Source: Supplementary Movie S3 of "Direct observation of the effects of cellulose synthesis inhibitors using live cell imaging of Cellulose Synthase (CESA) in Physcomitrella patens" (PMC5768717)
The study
The authors tag cellulose synthase (CESA) proteins of the moss Physcomitrella patens with a green fluorescent protein, film them at the surface of living protonemal (filament) cells, and test two cellulose synthesis inhibitors, DCB and isoxaben.

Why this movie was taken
It is the representative solvent control (0.1% ethanol, no inhibitor) for the mEGFP-PpCESA5 inhibitor experiments. The line is a ppcesa5 knockout expressing mEGFP-PpCESA5 from the maize Ubiquitin promoter. Plants were 5 to 8 days old, regenerated from protoplasts and mounted on an agar pad. Single greyscale panel showing one protonemal cell; bright signal is mEGFP-PpCESA5. Imaged at the cell surface by variable angle epifluorescence microscopy (100x TIRF objective), one frame every 2 s; the printed clock runs from 00:00 to 05:00 (min:s). Scale bar probably 5 µm, as in the matching figure; its length is not printed in the movie.

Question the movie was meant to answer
How are mEGFP-PpCESA5 particles distributed at the cell surface, and what do they do over time, without inhibitor?

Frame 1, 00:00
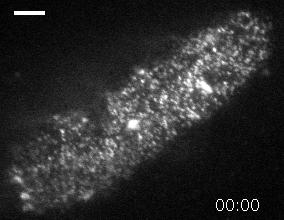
This moss protonemal cell is building its wall with cellulose synthases embedded in the plasma membrane. In land plants, CESA proteins assemble into rosette complexes, reach the membrane by way of the Golgi and vesicles, and polymerise UDP-glucose into glucan chains that leave the cell and crystallise as microfibrils. Work in Arabidopsis indicates that this synthesis pushes each complex through the membrane at roughly a few hundred nanometres per minute, often along cortical microtubules. Movement therefore serves as a proxy for catalysis, and particle density reflects the balance of delivery and removal. DCB and isoxaben could disturb either, so this ethanol control sets the baseline for both.

At the start, mEGFP-PpCESA5 is abundant across the exposed cell surface as densely packed, diffraction-limited puncta, probably complexes or small clusters of them, with no obvious long tracks or strong polarity. The ubiquitin promoter may raise this density above native levels. A few much larger, brighter bodies are probably Golgi or other endomembrane compartments close beneath the membrane, though aggregates are possible. The fainter signal at one end may only mean that the curved surface is less well illuminated there. One frame cannot show whether the puncta are moving, so activity remains to be tested.

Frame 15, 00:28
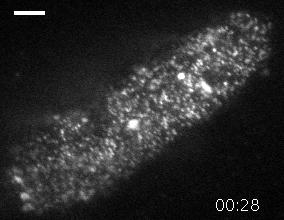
A CESA5-bearing compartment has probably been carried up from the cytoplasm to the cell cortex. A small spot flares at 00:20 near the elongated body and dims by 00:24; a compact, round, roughly micrometre-wide body then appears beside that place at 00:26 and is brighter still at 00:28, about 0.7 µm from the first flare. Complexes gliding at a few hundred nanometres per minute could not gather this fast, so Golgi or vesicle transport along the cytoskeleton is more likely, with the body rising into the illuminated layer. Whether it delivers CESA to the membrane cannot be seen yet. Shorter flashes on both flanks at 00:14–00:20 are probably other carriers touching the cortex briefly.

The older large bodies have stayed in place for 28 s. This weakens my Golgi reading for them, since freely moving Golgi should have shifted; tethered compartments or aggregates now fit at least as well.

The puncta keep a similar overall density and most of their fine pattern. At Arabidopsis speeds of about 350–400 nm/min (PMC6161165), gliding would cover only about 0.2 µm in this time, so so little change is compatible with active synthesis.

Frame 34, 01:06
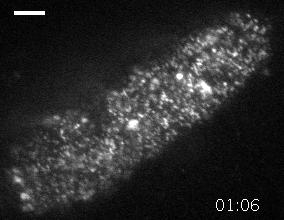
The newly arrived CESA5 compartment now appears held at the cortex rather than passing through. From 00:28 to 01:06 it wanders within less than a micrometre while its brightness falls by about a third and recovers, probably because it shifts in depth within the shallow illumination. Confined jitter suggests loose tethering to cortical actin or microtubules, where a Golgi body or vesicle cluster could supply CESA to the membrane; no puncta are seen leaving it. On the flank about 2.5 µm away, a smaller body sharpens at 00:48–00:56 at a place where faint haze lies before and after. That fits a structure moving in depth at one site better than a carrier passing through.

Mid-cell, about 8 µm from the elongated body, a diffuse patch of CESA5 signal brightens from about 00:58 and remains at 01:06, probably another compartment rising towards the membrane. The oldest round body stays fixed.

In the membrane, puncta density holds, and some groups near mid-cell keep their arrangement, as slow gliding would allow. A short straight line of signal about 2.5 µm long, faint towards the brighter end from the start, becomes sharper. Its persistence makes a moving particle unlikely and complexes aligned along a microtubule more plausible, though chance alignment is possible.

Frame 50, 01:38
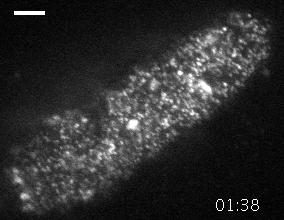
The CESA5 compartment that arrived at about 00:28 stays tethered, while a second carrier makes a short visit nearby. The tethered body fluctuates in brightness without drifting more than about half a micrometre, and is dimmer and smaller at 01:34–01:38. It dimmed as much around 01:00 and recovered, so movement in depth explains this better than loss of contents, and no local rise in puncta marks a delivery.

A bright carrier appears mid-cell at 01:24, jitters near one place until 01:32, then shifts almost a micrometre within about two seconds, dims and is lost by 01:38. A pause followed by a step this fast suits a vesicle or small compartment held briefly and then moved along the cytoskeleton; synthesis-driven gliding would be far slower, and fusion cannot be claimed.

The elongated body broadens on one side at 01:08–01:10 and is a compact rod again by 01:14, probably because another compartment briefly lay against it. The oldest round body stays put, and the diffuse mid-cell patch persists. Membrane puncta keep their density, so the CESA population looks roughly steady. The short line towards the brighter end has shortened to somewhat under 2 µm but is still recognisable at 01:38, which keeps microtubule alignment plausible.

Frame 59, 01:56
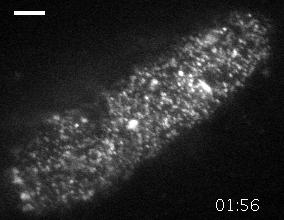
Small CESA5 carriers keep making brief contact with the cortex, while the membrane population stays steady. A round, bright spot is present at 01:40 alone, about 2.5 µm from the compartment that arrived at about 00:28, and is gone by 01:42. It lies about 2.5 µm from where the previous mid-cell carrier was last seen at 01:36, so it could be that carrier touching the cortex again, or a new one rising from the cytoplasm. Fission from the tethered compartment is less likely, since that compartment looks no dimmer at 01:40. Neither fusion nor delivery can be read from so short a visit, because no puncta are seen spreading from the site.

The tethered compartment brightens again from 01:40 and stays nearly stationary through 01:56, so its earlier dimming was not a loss of hold.

The diffuse mid-cell patch, in place since about 01:00, sharpens into a brighter spot at 01:56, probably as the same structure rises slightly. Another small punctum mid-cell brightens from 01:50. Puncta density and several mid-cell groupings hold, as expected when gliding would cover only about 0.1 µm.

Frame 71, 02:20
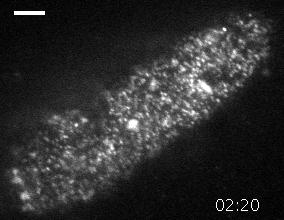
The CESA5 compartment that arrived at about 00:28 loosens from its position after about 105 s and mostly leaves the illuminated layer. It stays bright and nearly in place through 02:08, weakens from 02:10, shifts by about half a micrometre by 02:12 and is barely visible at 02:16. A dim, blurred spot is then present at 02:18–02:20, about 0.7 µm from where it had been held. A tether probably released and let it sink, and the remnant may be the same body lying deeper. In Arabidopsis, Golgi bodies also pause beside small CESA compartments at the cortex (PMC10656550). Emptying by fusion is less likely, because no burst of puncta spreads from the site, though gradual delivery during the stay cannot be excluded.

The flank structure seen at 00:48–00:56 sharpens again at the same place from about 02:08, and the mid-cell patch repeatedly blurs and sharpens without moving away. Both are better read as persistent structures changing depth than as new carriers. The rod and the oldest round body remain anchored. Membrane puncta hold their density through the release, so this compartment does not noticeably set the surface CESA5 level over tens of seconds.

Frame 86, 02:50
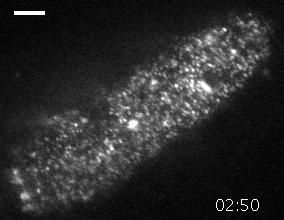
CESA5 compartments seem to move up and down at fixed cortical sites more than they travel along the surface. Where the tethered compartment had been released, the dim remnant persists, brightens at 02:30 to most of its former strength and fades by 02:40. This is probably the same body returning briefly towards the membrane, although a new carrier using the same site is possible. About 2 µm away, the flank structure stays bright in place through 02:42, then alternates between blurred and sharp to 02:50. Blurring without sideways travel suggests sinking below the illuminated layer.

A compact spot appears abruptly at 02:48 about 4.5 µm from the rod, towards mid-cell, and is still bright at 02:50. Sudden appearance without an approach along the surface suits a small carrier docking. Nearer the brighter end, a punctum already in place also brightens at 02:50.

Some membrane signal there forms short, roughly parallel streaks across the cell's long axis, clear at 02:44–02:50. These may be complexes following cortical microtubules, but dense puncta could align by chance.

The CESA5-poor patch beside the rod stays open. The rod and oldest round body remain anchored, and overall puncta density holds, consistent with balanced delivery and removal or slow turnover.

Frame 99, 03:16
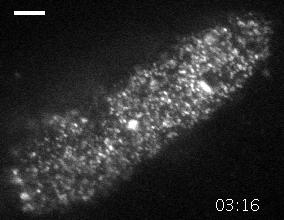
A small CESA5 carrier probably docks at the cortex for about 20 s. The compact spot that appeared at 02:48, about 4.5 µm from the rod, stays within about 0.1 µm at nearly constant brightness through 03:08 and is gone by 03:10. Sudden arrival, firm hold and sudden loss suit a tethered vesicle or small CESA compartment. Release and fusion remain open: no burst of puncta follows, but a faint punctum within half a micrometre is visible afterwards, so a small delivery cannot be excluded.

On the flank, another spot stands out at 03:02–03:10 and is gone by 03:12. About 3.5 µm from the rod, a weaker spot brightens by 03:08, stays strong to 03:14 and dips at 03:16, which a small change in depth would explain. The punctum nearer the brighter end keeps its place throughout, so it is a lasting structure rather than a visiting carrier.

The short streaks across the cell's long axis remain discernible, making some lasting order, perhaps along cortical microtubules, more plausible than chance. Those tracks are unlabelled, so this stays a guess. The rod, the oldest round body and the CESA5-poor patch persist, and overall puncta density remains steady.

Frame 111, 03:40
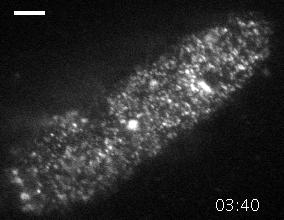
The long-lived mid-cell CESA5 structure probably rises closer to the membrane again. This patch, about 8 µm from the rod and recognisable since about 01:00, has blurred by 03:16–03:18, condenses by 03:24–03:28 and holds its place through 03:40. Sharpening without sideways travel over several seconds suggests a tethered compartment moving in depth, and nothing is seen leaving it.

Nearby, the mid-cell group of puncta forms a hooked row that reads as a loop about 1.5 µm across at 03:16–03:20 and opens by 03:36, while the brightest punctum stays put. A ring-shaped compartment or puncta arranged by chance could both give this.

The spot that dipped at 03:16, about 3.5 µm from the rod, is bright again at 03:18 and stays within about half a micrometre to 03:40. Puncta around it brighten and blur, but average signal beside the rod hardly rises, so this looks more like rearrangement in depth than net insertion. On the opposite flank, an elongated patch gradually dims, probably by sinking or losing CESA5.

No brief, isolated carrier visit stands out. The parallel streaks towards the brighter end persist. The rod, the oldest round body and overall puncta density also persist, so local changes leave the surface population roughly steady.

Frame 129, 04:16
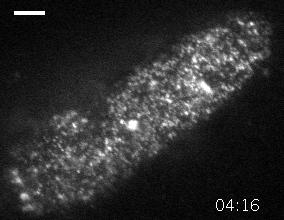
A CESA5-bearing structure stays docked beside the rod throughout this interval, while a separate carrier makes a short visit far from it. The spot about 3.5 µm from the rod holds within about half a micrometre from 03:40, flares as a compact round body at 04:10 and weakens at 04:16. A similar dip at 03:16 was followed by recovery, so this one does not establish departure. A companion spot within about 1.5 µm of it stands out from 03:46 and has faded by 04:16, with no fresh cluster of puncta.

In the cell's dimmer half, a bright spot appears suddenly at 04:02, stays near one place until 04:14 and is gone by 04:16. That fits a carrier pausing at the cortex for about 12 s; release and fusion are both possible.

Beside the CESA5-poor patch, signal gathers from about 03:44 into a curved row about 2 µm wide that becomes a rough loop by 04:12. It may be a ring-shaped compartment or puncta arranged in a curve. The long-lived mid-cell structure remains in place but softens, consistent with shifting depth. The mid-cell punctum stretches to about 1 µm from around 04:00, probably as neighbouring complexes merge with it optically. The rod, oldest round body and overall puncta density persist.

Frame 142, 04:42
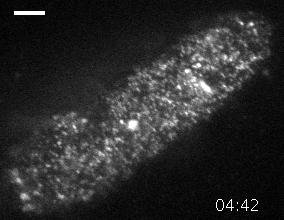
One long-lived CESA5 compartment probably leaves the cortex, while a docked spot near the rod remains. The mid-cell structure recognisable since about 01:00 stays distinct through 04:30, fades at 04:32 and is not recognisable from 04:34. This ends a stay of more than three minutes within a few seconds and without spreading new puncta, so sinking after release fits better than bulk delivery to the membrane.

The spot about 3.5 µm from the rod is bright again at 04:18, after its dip, and remains in place until 04:42, when it becomes round and brighter. About 2 µm away, a second spot brightens at 04:38–04:42 beside the loop, which remains visible through the interval. In Arabidopsis, Golgi bodies carrying CESA look ring-shaped (PMC10656550), but a curved row of puncta could look the same. On the flank, a further body brightens from 04:26 and stays, probably another compartment nearing the cortex.

The mid-cell punctum lengthens from about 1 µm to 2 µm across the long axis by 04:28 and keeps that form, perhaps as complexes gather along a microtubule. Another punctum about 4 µm from the rod holds its place and slowly brightens. The rod, the oldest round body and overall puncta density persist.

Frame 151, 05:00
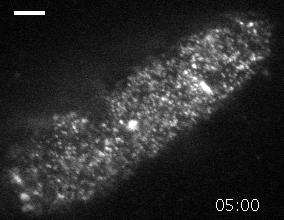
A ring-shaped CESA5-bearing compartment possibly sits at the cortex near the rod. The loop seen there for about a minute brightens at 04:44, reads as a ring about 1.5–2 µm wide at 04:52–04:56, then opens by 05:00. Persistence in one place makes chance grouping less likely and a Golgi body more plausible, though a curved row of puncta remains possible without a Golgi marker. The neighbouring docked spot stays bright until 04:52, weakens at 04:54–04:56 and brightens again by 04:58, so it fluctuates at a held site rather than leaving. The flank body fades into haze by about 04:56, with no burst of puncta.

The mid-cell streak has lasted about half a minute at its full 2 µm length when it shrinks towards a punctum after 04:56, so this order lasts tens of seconds at least.

Over five minutes without inhibitor, CESA5 puncta stay dense while the rod and oldest round body move no more than about 0.2 µm, which favours tethered bodies or aggregates. Puncta that can be followed for at least a minute drift at a median of about 0.15 µm/min with no common direction. That is a speed range suited to synthesis-driven gliding, slower than in Arabidopsis, though this movie alone cannot prove catalysis.

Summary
This moss cell keeps a dense, slowly moving CESA5 population at its surface while larger CESA5-bearing compartments rise, sink and pause beneath it. In other plants, the Golgi and vesicles deliver CESA complexes, and glucan synthesis pushes them through the membrane. Here, detectable puncta stay at about 0.6 per µm² from 00:00 to 05:00. Their fine pattern changes gradually: most of it survives half a minute, but little survives five minutes. Puncta followed for at least a minute drift at a median of about 0.15 µm/min, in no common direction.

One compartment reaches the cortex at about 00:26–00:28, jitters within about a micrometre and is released at about 02:10–02:16; a remnant brightens near the same site at 02:30. Smaller carriers pause for seconds, as at 01:24–01:36, 02:48–03:08 and 04:02–04:14, then vanish. Other structures stay at one site for minutes while blurring and sharpening, including a mid-cell one from about 01:00 to 04:30. No burst of puncta follows any loss, so departure from the illuminated layer fits better than bulk fusion. A loop seen from about 03:44 suggests a Golgi body, unproven. The rod and oldest round body stay anchored. Short streaks, clear from 02:44, hint at microtubule alignment.

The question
The movie answers the distribution part clearly and the behaviour part in outline. Without inhibitor, mEGFP-PpCESA5 forms dense puncta across the exposed surface, with no strong polarity and a few larger bodies among them; 00:00, 01:38, 02:50, 03:40 and 05:00 all show this. Puncta persist as a population and glide slowly. The middle half of followed puncta move at about 0.08–0.21 µm/min, and their displacement grows almost in proportion to time, as directed motion would. This is slower than the roughly 0.35–0.4 µm/min measured for Arabidopsis CESA6 (PMC6161165). In the study's DCB movie, the same tracking gives about 0.03 µm/min and the pattern hardly changes, so the drift here is not just measurement error and probably depends on synthesis. Crowding favours long-lived, easily followed puncta, so the speed is approximate, and one cell per condition is not a test. Membrane lifetime of individual complexes remains unmeasured.

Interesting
First, the rod and oldest round body move no more than about 0.2 µm in five minutes, less than puncta gliding at the median speed would. They may be tethered stores or aggregates caused by overexpression. I am confident of the immobility, but not the identity. Golgi and endosome markers, FRAP and native-promoter expression would test this.

Second, compartments hold fixed cortical sites, brightening and dimming in place, and some that seem to vanish return within seconds. The 02:48–03:08 carrier holds within about 0.1 µm for 20 s and is lost within two seconds. The cortex may tether compartments, with delivery too small or gradual to see. I am moderately confident of the tethering, less so of what ends each stay. Two-depth imaging with actin or microtubule disruption would separate sinking from fusion; FRAP of the membrane would measure delivery.

Third, a CESA5-poor patch beside the rod stays recognisable from 00:00 to 05:00. It could mark restricted delivery, or membrane held out of the illuminated layer. I am fairly sure it persists, but unsure why. A general membrane dye with a microtubule marker would tell.

